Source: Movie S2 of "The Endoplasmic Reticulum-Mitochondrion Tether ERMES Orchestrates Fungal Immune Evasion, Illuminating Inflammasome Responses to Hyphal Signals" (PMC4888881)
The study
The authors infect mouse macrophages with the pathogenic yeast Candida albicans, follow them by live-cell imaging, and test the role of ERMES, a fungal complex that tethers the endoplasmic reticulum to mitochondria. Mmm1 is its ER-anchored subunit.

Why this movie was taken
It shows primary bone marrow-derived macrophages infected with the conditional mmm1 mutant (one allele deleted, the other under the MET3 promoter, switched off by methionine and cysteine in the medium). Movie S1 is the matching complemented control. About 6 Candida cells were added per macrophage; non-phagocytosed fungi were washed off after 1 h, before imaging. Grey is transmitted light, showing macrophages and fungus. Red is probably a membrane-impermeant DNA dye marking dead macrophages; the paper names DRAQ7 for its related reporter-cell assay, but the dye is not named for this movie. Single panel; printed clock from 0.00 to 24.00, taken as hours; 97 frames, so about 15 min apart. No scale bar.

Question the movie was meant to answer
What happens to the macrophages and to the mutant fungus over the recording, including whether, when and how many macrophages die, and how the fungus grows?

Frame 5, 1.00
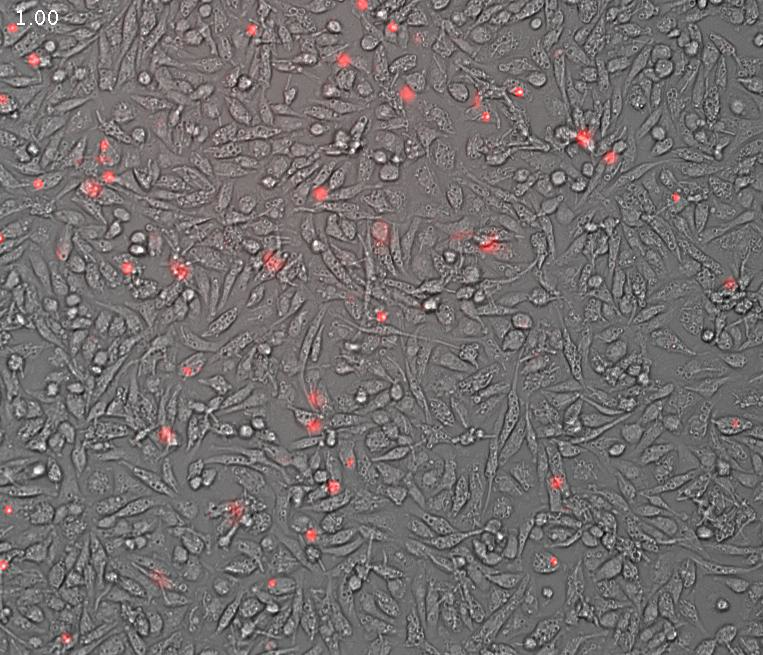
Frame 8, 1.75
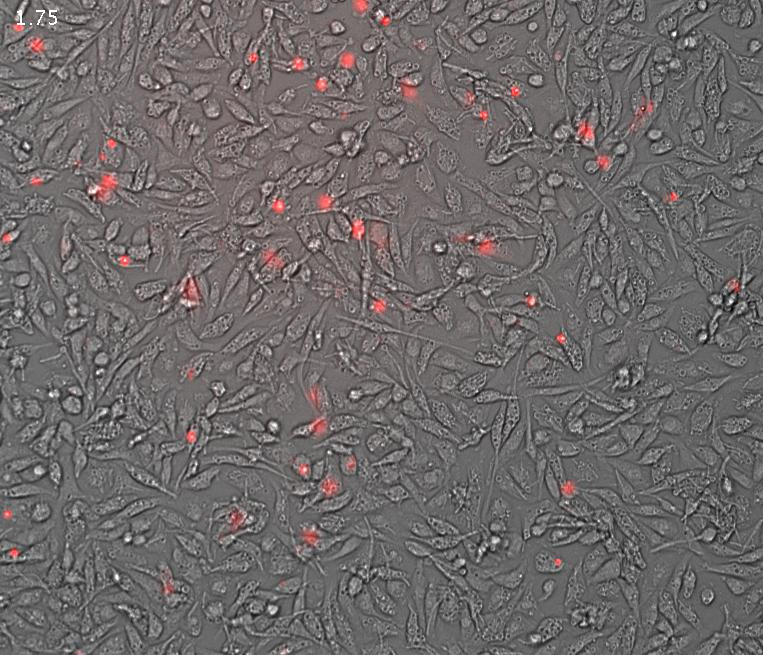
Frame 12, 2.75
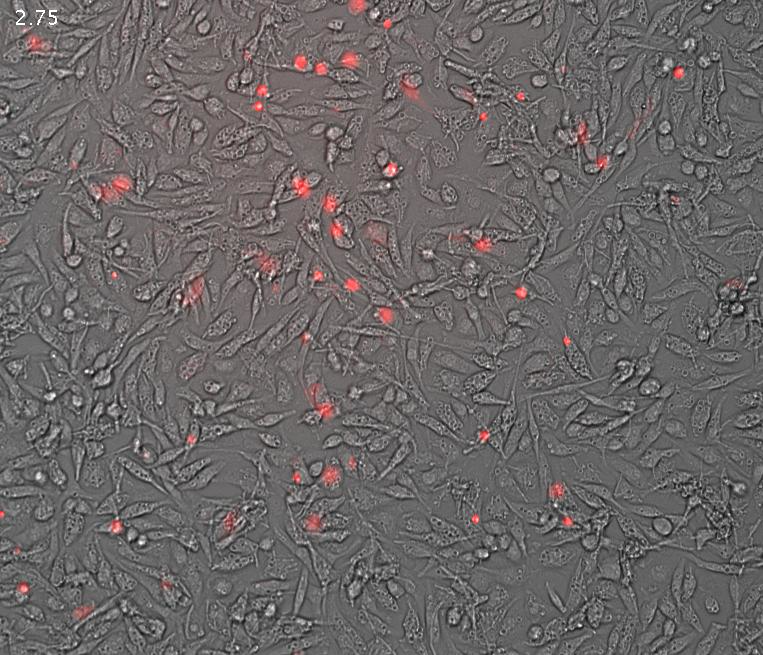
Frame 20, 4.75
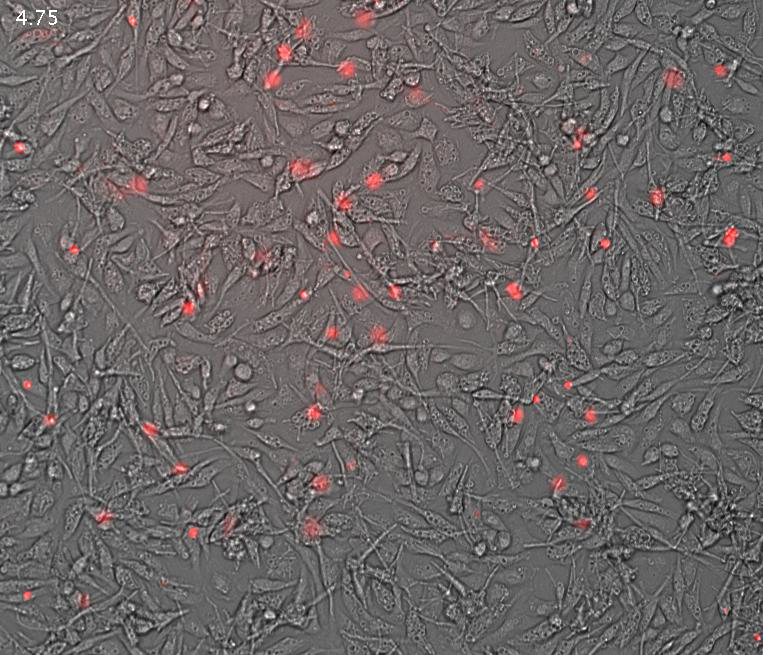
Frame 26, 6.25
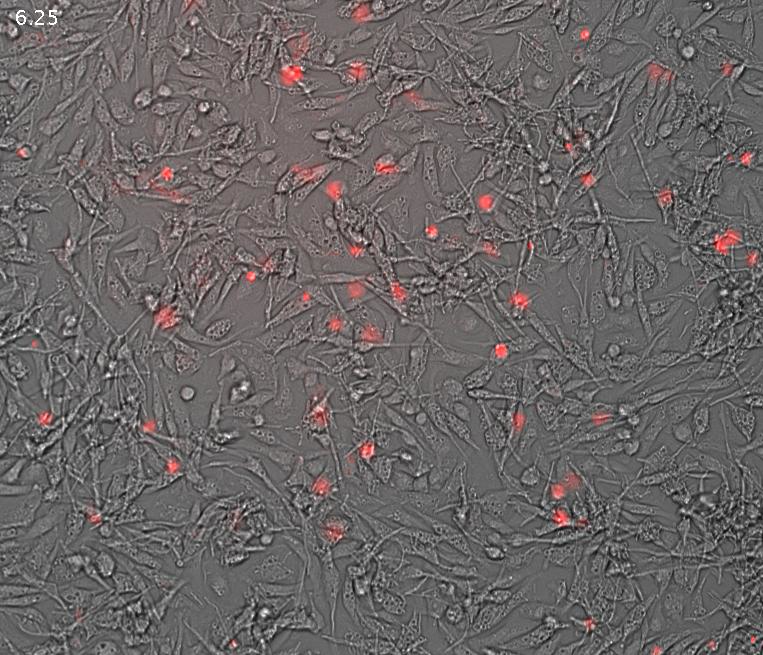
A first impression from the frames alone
A macrophage that probably ate a dead neighbour seems to survive to 24 h, still carrying faint dye in its vacuoles. Seen: a compact dye-positive spot lies on or beside this cell at about 0.50 to 1.25 and becomes dim and speckled by 1.75 to 2.50. A faintly dye-tinted vacuolated body then stays nearby, shifting and changing outline, in sampled frames through 24.00. It never shows the bright nuclear signal of a lysed cell. Established: macrophages engulf and digest dead cells. Inference: this is efferocytosis with slow or incomplete digestion, and the eater, which may also have acquired fungus from the corpse, survives among hyphae. The background only considers macrophages as victims. Clearance would also explain why the visible death count falls in mid-movie. Identity between sampled frames is probable, not proven.

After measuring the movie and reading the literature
Macrophage breaks down dye-stained body, stays intact
One macrophage in a yeast-infected dish carries a dead, dye-stained body that breaks up over about two hours, and the cell still excludes the dye at 24 hours; three other macrophages in this movie lost such a body early, but only this one was followed to the end, and what it ate is not labelled.

What cannot be tested comes first: nothing labels macrophage and fungus separately, there are no optical sections, and no survival comparison of eaters and non-eaters was possible. So the meal's identity, internalisation and any effect on death counts are inferences.

What is seen: at the first frame a motile macrophage already bears a compact body stained with DRAQ7, a dye kept out by living cells (Text S1). The body shifts as the cell turns and stretches, then breaks up between about 1.5 and 2.75 h. Local red falls from 8,600-10,800 units to 1,261 at frame 16, then stays at roughly 1,700-3,900 to 24 h, above the one neighbour measured. No lytic nuclear flash appears. Against a simple digestion story, the residue rises again around frames 75-85 while red haze also rises, and that neighbour reaches half the target's level at frame 95; the late tint may be partly haze, dye uptake or new debris. Dye in the vacuoles is not resolved. The cell becomes nearly stationary and smaller, though its outline still changes.

Three more cells in this movie lose a red body in the first three hours; in one, body and cell visibly merge. That makes 4 of 31 early spots, chosen for clarity, not a rate; at least five spots persist and several blur in place. Survival is known for 1 of these 4: two were followed only to 4.75 h, and a red spot appears where the third was lost, possibly its death. The control movie shows 3 such fading events in two crops, so the early behaviour is not special to the mutant. Four of five long-lived corpses ended brighter than they began and the fifth fell to 57% before partial recovery, which argues against general bleaching.

The best reading is uptake and breakdown of dead, dye-positive material, more likely a macrophage than a fungus by size alone. Nothing shows fungus passing to the eater. Survival is unremarkable, since most macrophages survive the mutant (Fig. 2B).

The spot count about halves by mid-movie. Clearance may contribute but is untested, and the paper's averaged curve does not fall.

The passages and figures opened do not report this. The kind of event is known: PMC6571464, PMC6796833 and, nearest, PMC5319838, where eaters of dead tuberculosis-infected macrophages usually die. What is left is one contrasting example among Candida hyphae.

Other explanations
1) Dead Candida engulfed, not a macrophage corpse: about 25%; about six fungi per macrophage (Fig. 2A), DRAQ7 stains accessible DNA of either (established), and the spot is on the small side. 2) Body stuck on the surface, DNA degraded outside: about 10%; no z-resolution, but the residue stays with the cell. 3) The tinted cell is itself the corpse: about 5%; against it, it moves and reshapes around the compact body. 4) Spill from the nearby corpse or rising haze: under 5% for the early event, which precedes that corpse; about 20% as a main source of the late tint. 5) Autofluorescence or lysosomal dye uptake: about 20% for the late tint; other vacuolated cells show weak red flecks late, and the late rise in the target fits this or new uptake. 6) Track swap: about 5%.

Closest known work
Nearest opened: PMC5319838 (passages): time-lapse of human macrophages picking up dead Mtb-infected macrophages, death validated with DRAQ7; same act; differs in pathogen and fate, since those eaters were very likely to die. PMC6571464 (passages): live consumer eats a dead macrophage and keeps its beads, with BMDM bead counts; no Candida, no death dye tracked. PMC6796833 (passages): BMDMs engulf necroptotic and pyroptotic cells efficiently, and, in L929 cells, almost all live eaters were Sytox Green positive; same principle of impermeant dye inside a live eater. Abstract only: PMC6396166, BMDMs engulf necrotic thymocytes; PMC7612538, live tracking of clearance in Drosophila. Searches on Candida with efferocytosis returned no matching report among titles and openings. Left as new: one example of the known event in a Candida culture with the eater dye-excluding to 24 h.

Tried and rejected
Rejected: identity swap in frames 1-32; general bleaching (5 long-lived corpses); dip as a threshold artefact (four thresholds); vacuole localisation of dye (unresolvable). Not fully rejected: corpse spill around frames 36-44 and haze in the late tint. Not done: eater against non-eater survival; blind scoring of all 31 early spots; a distance-matched neighbour. Movie S5 cannot show cell outlines.

